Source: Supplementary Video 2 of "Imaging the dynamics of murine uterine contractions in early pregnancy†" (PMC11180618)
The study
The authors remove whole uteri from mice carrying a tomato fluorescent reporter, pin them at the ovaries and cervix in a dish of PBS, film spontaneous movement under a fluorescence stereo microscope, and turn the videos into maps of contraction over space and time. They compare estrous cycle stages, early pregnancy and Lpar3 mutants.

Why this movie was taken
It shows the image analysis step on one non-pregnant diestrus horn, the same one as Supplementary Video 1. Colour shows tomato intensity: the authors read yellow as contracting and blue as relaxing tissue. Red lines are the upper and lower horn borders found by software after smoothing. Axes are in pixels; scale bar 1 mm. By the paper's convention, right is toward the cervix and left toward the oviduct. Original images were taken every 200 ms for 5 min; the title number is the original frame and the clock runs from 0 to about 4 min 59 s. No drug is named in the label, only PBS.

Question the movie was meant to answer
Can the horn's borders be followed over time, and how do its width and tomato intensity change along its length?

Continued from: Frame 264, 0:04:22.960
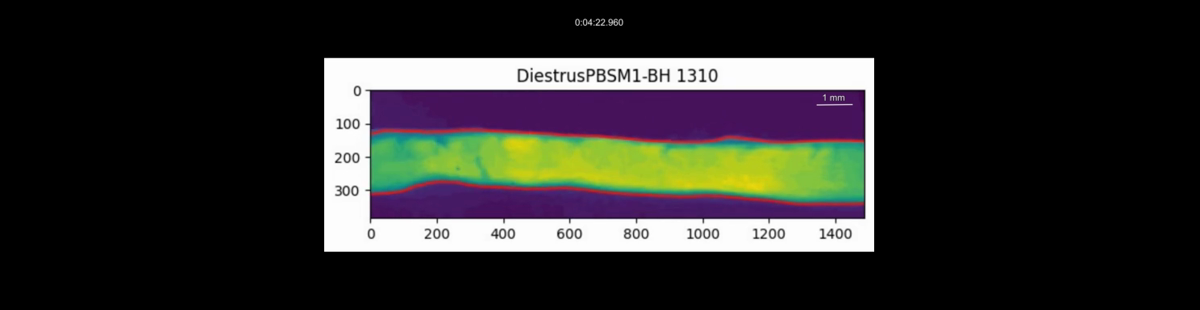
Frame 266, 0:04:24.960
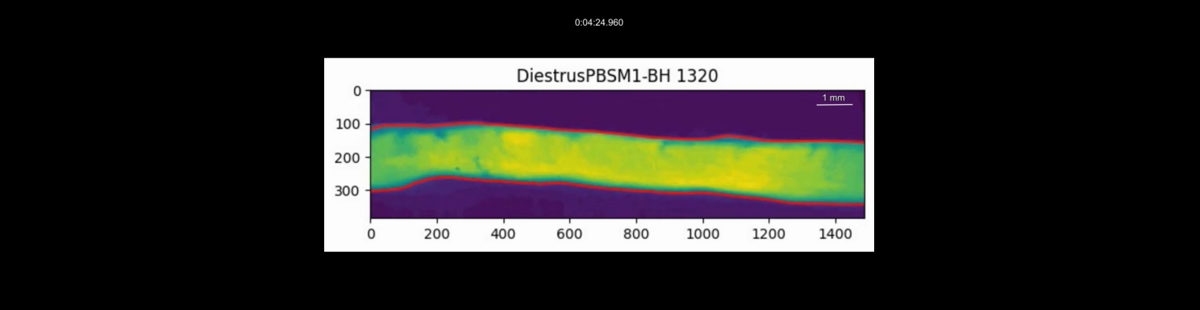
The oviductal two-thirds of the horn keeps bending the same way, moving sideways by another 0.15 to 0.2 mm while the cervical end stays put. The constricted segment near the tip starts to open faster: the lower border lags the upper, and tissue there widens by roughly 0.05 to 0.1 mm. Relaxing circular muscle would do this, though rolling of the moving tube could contribute. Width elsewhere hardly changes.

The bright focus and the mid-horn notch also move a little under 0.1 mm toward the oviduct, whereas the notch near the tip hardly moves along the tube. The wall between them therefore shortens slightly. Uneven longitudinal contraction toward the oviduct would fit, slightly stretching the tissue nearer the cervix, but tilt or a slipping pin could contribute. Tomato rises by a few percent near the tip; the smaller rise elsewhere in the map is rescaling.

The dark speck stays fixed again as the wall passes, and the streak nearly so. The swing averages a little under 0.1 mm/s, still faster than the travelling fronts.

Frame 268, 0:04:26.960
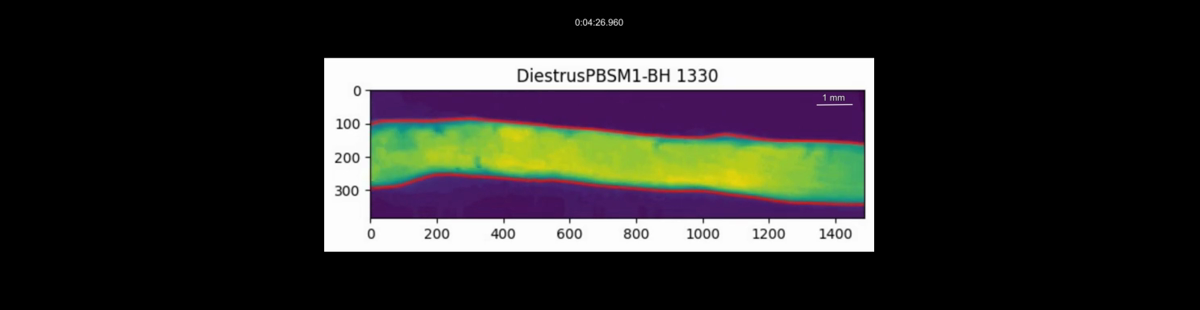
The horn is still bending the same way, but more slowly, and most of its wall is now drawn toward the oviduct. The oviductal part moves sideways by only about 0.1 mm while the far cervical borders stay nearly put. The mid-horn notch and a dark mark near the cervix shift about 0.1 mm along the tube, but the notch near the oviductal tip and the bright focus shift much less. Shortening between the focus and mid-horn therefore remains likely, probably by longitudinal muscle, although a yielding pin could add to the movement at the cervical end.

The constricted segment near the tip keeps opening, by another 0.05 mm or so, and no front crosses the moving tissue. Tomato appears to fall in the bright focus and along the cervical edge of the bulge, but the whole map dims together by about 2% and unscaled tomato (Supplementary Video 1) changes only about 1% or less, so this is no evidence for easing tone. The speck and streak again hold position while the wall moves.

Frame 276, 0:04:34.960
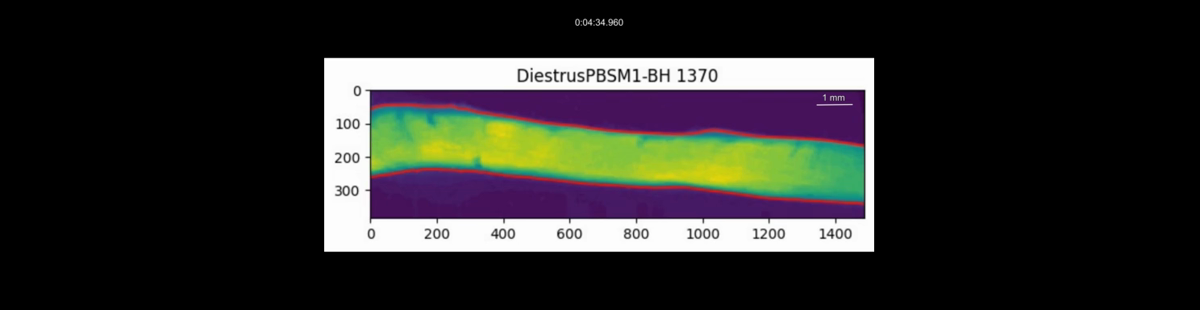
Longitudinal muscle probably keeps pulling the wall toward the oviduct, while the constricted segment near the tip opens clearly. The mid-horn notch travels about 0.45 mm that way and the bright focus and cervical mark about 0.3 mm, but the tip notch only about 0.2 mm. Wall between the tip notch and mid-horn therefore shortens by about 0.2 mm, most of it between the focus and the mid-horn notch. The dim zone at the cervical end extends toward the oviduct, as expected if less contracted tissue is drawn along and perhaps stretched; a yielding pin remains possible.

The oviductal part swings a further 0.4 mm or so, steadily, at about 0.05 mm/s. Beside the tip notch, the upper border moves about 0.4 mm but the lower only 0.1 mm, so the same tissue widens by roughly 0.2 to 0.25 mm, from about 1.3 to 1.5 mm. Circular relaxation fits, yet tomato there rises rather than falls. The dim upper margin broadens and a dark groove sharpens, so rolling or flattening of the tube may account for part of the widening.

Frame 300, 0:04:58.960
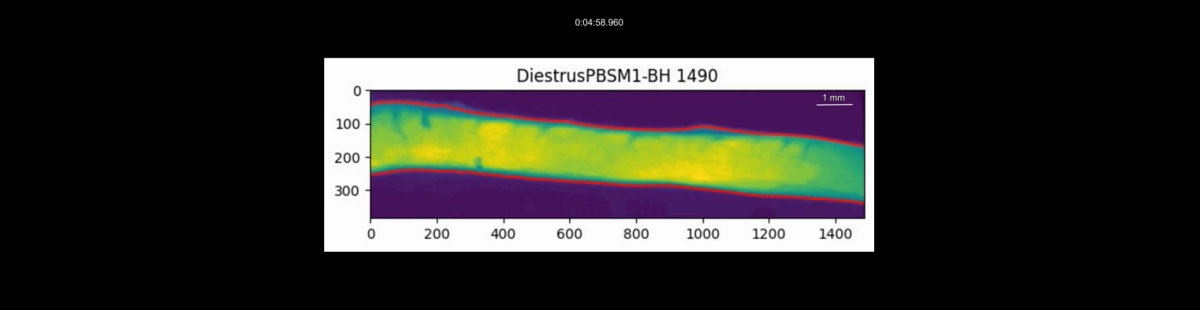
The pull toward the oviduct runs down and the tip constriction finishes opening, leaving the horn nearly still as the movie ends. The hump, mid-horn notch and cervical mark travel about another 0.35 to 0.4 mm that way and the tip notch about 0.15 mm, mostly by 4:42–4:46. Wall between the bright focus and the mid-horn notch shortens by about 0.25 mm more. Longitudinal shortening probably stops, its tension balanced by the pins and stretched wall; a yielding pin that reached its limit would look similar.

Tissue beside the tip notch widens by a further 0.05 to 0.1 mm and then holds. The segment that was about 1.2 mm wide before the swing is now about 1.6 mm, so its constriction is gone. Lasting circular relaxation is likely, but tomato there rose rather than fell, so rolling, flattening or changed focus probably contributes. The software border also skirts a faint margin nearby, making small width changes there uncertain.

The brighter zone of the bulge moves toward the oviduct with its wall, not toward the cervix, and unscaled tomato (Supplementary Video 1) changes by only a few percent. New circular recruitment is not evident.

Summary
The isolated horn contracts without blood supply or central input. Its circular muscle narrows the tube; its longitudinal muscle shortens and probably bends it. Pacemaking and gap-junction coupling are known from other work, not shown here.

From the start, a contraction beside the cervical bulge spread toward the cervix at roughly 0.03 mm/s, stalled near 1:11–1:17 and eased by 1:48. The oviductal waist was first mostly carried by its sliding wall, then spread toward the oviduct after about 0:45. From about 1:45 activity spread cervically from the oviductal part, becoming a ring that pinched both borders around 2:00–2:05 and stalled near 2:30. From about 2:54 to 3:22 the cervical half shortened by 0.6 mm and widened, pulling the oviductal wall with it, and a segment near the oviductal tip narrowed and stayed narrow. From 4:22 the horn bent, its wall moved toward the oviduct and this constriction opened from about 1.2 to 1.6 mm, slowing after about 4:46. Longitudinal pull is likely, but a yielding pin could look similar.

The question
The movie answers partly. Border tracking is convincing: the software follows the horn through bending (1:24), straightening (3:08) and the final tilt (4:58), although it skirts a faint margin near the oviductal tip when the horn is bent. Width and tomato both vary locally. The cervical front at 0:14–1:24 and the ring at 2:05 combine brightening with narrowing, supporting the authors' reading there. Elsewhere they separate: at 0:00 a wide segment is bright, by 2:42 the ring dims while narrow, and after 4:22 the tip widens as it brightens.

Tomato cannot be compared between times in this map, because each frame is stretched to its own brightest tissue. The broad fade at 0:14–0:21 and the broad rise by 3:46 are mostly this rescaling: in the unscaled recording of the same horn (Supplementary Video 1) average tomato varies by only about 5% over the whole movie. Oblique borders, rolling and focus also affect these measurements, and no independent measure of force or calcium checks them.

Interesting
First, fronts travelled both ways at only about 0.02–0.08 mm/s and stalled while muscle stayed short; electrical waves in the non-pregnant rat uterus run at 1.6–5.4 mm/s (PMC10973447). This could mean stepwise recruitment limited by coupling or refractoriness. I am fairly confident for the cervical front, ring and late tip constriction, because each moved relative to wall notches. The dark speck and streak near the oviductal waist lie outside the moving wall and cannot serve as references. Calcium imaging with surface fiducials, with and without gap-junction blockers, would test it.

Second, the cervical half seems to change length with its circular state: it grew by about 0.8 mm as circular contraction spread, and later shortened while widening. Squeezing a tube of nearly constant volume could cause the first and longitudinal contraction the second. The length changes are clear, their cause moderately so. Layer-specific calcium reporters and pin tracking would test it.

Third, during the late bend the tip constriction opened as the wall moved toward the oviduct and the middle shortened by about 0.6 mm. Circular relaxation with longitudinal contraction is one explanation; rolling and a yielding pin are others. Side-view imaging and force recording at each pin could decide.

